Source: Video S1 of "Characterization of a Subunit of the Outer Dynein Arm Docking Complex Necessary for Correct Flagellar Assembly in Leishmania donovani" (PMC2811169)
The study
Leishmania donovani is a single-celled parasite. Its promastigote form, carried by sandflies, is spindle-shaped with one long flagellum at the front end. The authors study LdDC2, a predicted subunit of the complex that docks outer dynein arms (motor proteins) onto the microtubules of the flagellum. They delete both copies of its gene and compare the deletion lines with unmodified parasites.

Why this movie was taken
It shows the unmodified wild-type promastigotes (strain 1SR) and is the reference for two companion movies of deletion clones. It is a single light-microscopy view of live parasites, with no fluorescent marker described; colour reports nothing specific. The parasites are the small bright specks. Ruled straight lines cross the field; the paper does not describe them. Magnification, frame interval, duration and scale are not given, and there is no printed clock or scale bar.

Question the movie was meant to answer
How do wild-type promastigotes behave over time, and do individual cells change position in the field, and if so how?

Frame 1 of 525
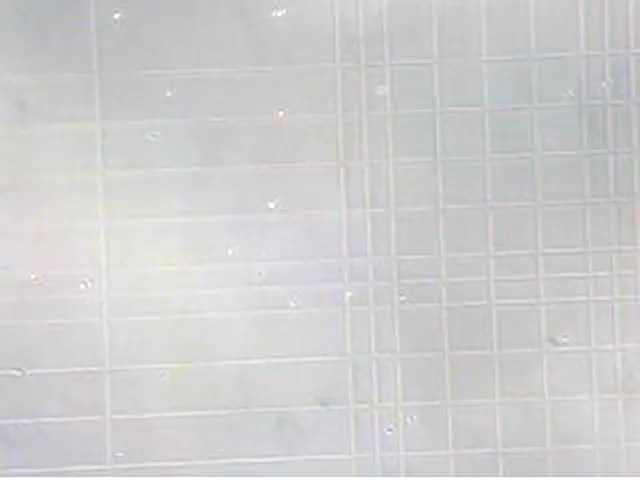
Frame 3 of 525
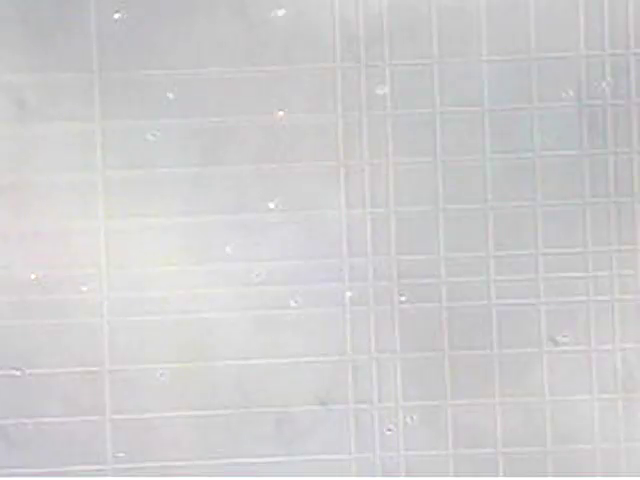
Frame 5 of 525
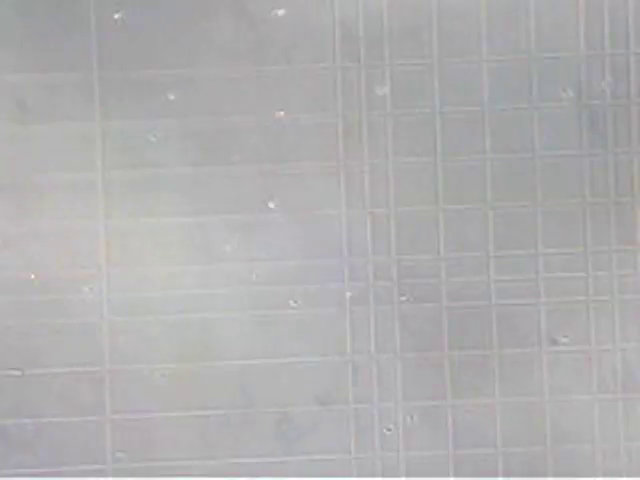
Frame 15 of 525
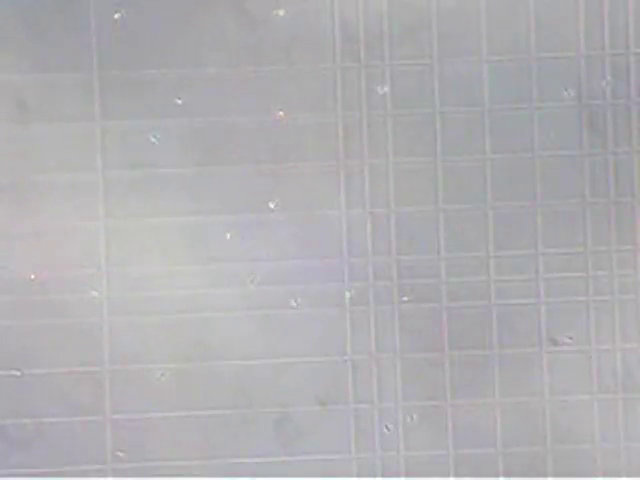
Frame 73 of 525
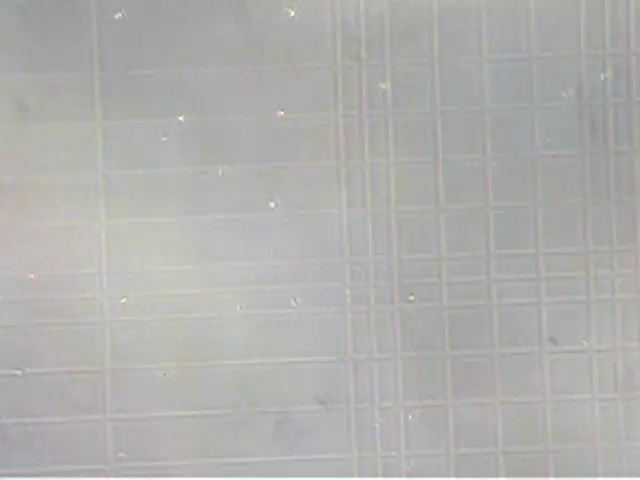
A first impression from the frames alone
A 'creeping' cell slowly traces an almost closed loop. The notes treat this cell as a creeper, but its positions relative to the ruled lines form a circuit. It moves up until about frame 120-135, right and slightly down until about 195-225, down until about 300, then down-left and left. It returns close to its starting point at about frame 420-435 and leaves up-left. The sense is clockwise on screen, and the loop is only one to two body lengths across. Nearby bright specks stay fixed throughout, so stage drift or flow cannot draw this loop. Random jitter would be unlikely to turn one way for about 400 frames. A persistently asymmetric, perhaps rotational, beat or a wall-induced torque is a plausible cause (inference; the flagellum is not resolved). Little net displacement would therefore not mean weak motility: endpoint displacement would score this cell as nearly immobile.

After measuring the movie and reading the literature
One slow Leishmania cell traces a closed loop
In the wild-type movie, one of eight slow parasites carried its body once around a circle about one body length wide and came back to its start, so a start-to-end measurement would wrongly call that cell nearly still.

One of eight slow wild-type cells in Video S1 makes a closed loop. Two limits come first. Corrected for picking one of eight, such a loop arises in unbiased random walks with probability 0.06-0.20, and the reader's own test, cumulative turning, does not beat Brownian motion (p = 0.62). And the cause cannot be tested: no flagellum, anchor, frame rate or scale is available.

What is seen is solid. Beside the central lines, this cell carries its centre once clockwise around a circle of radius 5.6 +/- 0.9 px, is back at its start by about frame 406-431, then leaves up and left. If the grid is a standard counting chamber, 1 px is roughly 1 um (inference), so the circle is about one body length wide. Specks A-C nearby do not share the motion. Removing the ruled line and changing the tracking settings leaves the winding at 361-369 degrees with almost no backward step. The path is 41 px for a net 1 px, so for this cell endpoint displacement would mean 'immobile'. The other seven slow cells do not close their paths.

The mechanism is open. The cell changes outline around the circuit, and because the circle is no bigger than the cell, a body swinging about an attachment would draw the same track as tight circling. The footprint covers the centre in 89% of samples, as it would for either. The fitted axis is often radial but never turns through 360 degrees, which counts against both simple models. In the first deletion clone, 1 of 11 seeded objects makes a similar loop, counterclockwise. It appears to swing beside a stationary lobe, but my attempt to measure that lobe failed. No usable object in the second clone looped.

A general clockwise bias is not shown: 7 of 8 slow cells turn clockwise, but p = 0.055, five fast swimmers show none, and two deletion-movie cases turn the other way.

The paper reports directed movement in wild type and wiggling in mutants; Figures 5-8 show fixed cells, lengths, growth and ultrastructure, not tracks. The nearest work, PMC5308837, already describes curving Leishmania paths and the risk of futile circles; others describe a beat that rotates the cell and displacement over path length as the measure. What is left as new is one measured example, useful mainly as a caution to score path length, closure and displacement together.

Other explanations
1) Chance loop of a persistent, unbiased walker: about 25%. FOR: corrected p = 0.06-0.20; 7 of 8 slow movers do not close; slow cell c turned the other way. AGAINST: near-constant radius, almost no backstep.
2) Stage drift, flow or vortex: about 1%. AGAINST: fixed specks; neighbours move in different directions.
3) Ruled-line or tracking artefact: about 2%. AGAINST: same loop after line removal in five settings. Outline change contributes to the centroid path by an unknown amount; it is included in the pivot reading.
4) A fixed asymmetric beat or wall torque with one handedness (the reader's proposal): the beat cannot be tested here. Counts: 7 of 8 slow S1 movers turn clockwise, weighted sign-flip p = 0.055; 5 fast swimmers show no common sense; the S2 loop and the S3 traveller turn counterclockwise. Population handedness is not established.

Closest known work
Nearest: PMC5308837 (passages read), L. mexicana: promastigotes swim at variable speed along curving tracks with occasional sharp turns; near-symmetric cells risk 'futile circular swimming paths'. Same: curved paths, low directionality. Differs: the passages describe no body-length closed loop of one slow cell. Left as new: only this single L. donovani example, with its measured radius and closure.
PMC7595685 (passages): asymmetric base-to-tip beat of fixed polarisation rotates the cell. Same: a possible mechanism. Differs: beats resolved, no slow loop.
PMC12637542 (preprint, passages): parental cells rotate at 45 +/- 25 deg/s, outer-arm mutants at 16-19 deg/s; directionality = displacement / path length. Same: rotation and the needed metric. Differs: rates cannot be compared, as the frame rate here is unknown.
PMC6615630 (passages): directionality = velocity/speed; dDC2 mutant clusters with uncoordinated swimmers.
PMC8238501 (passages): no population chirality in 3D tracks.
PMC6333917 (passages): simulated puller has no stable boundary swimming; asymmetric bodies not modelled.

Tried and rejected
Whole-frame registration to the grid (line jitter). Cumulative heading as the test (p = 0.62). Median background alone (contains the slow cell; replaced by line interpolation). Shared handedness as a headline (p = 0.055, contradicted by one slow cell and the deletion movies). Axis orientation as proof of pivoting (ambiguous). Tracking the stationary S2 partner lobe (tracker switched lobes), so its stillness is by eye only. Winding as a loop test on its own: open arcs also score 157-257 deg about their own centroid, so closure is needed too. First track of cell G was lost and re-seeded. First registration script failed. Side note: one V-shaped object in S3 moves about 79 px net while a fixed speck moves 0 px, against 'unable to translocate'; its identity was not established.

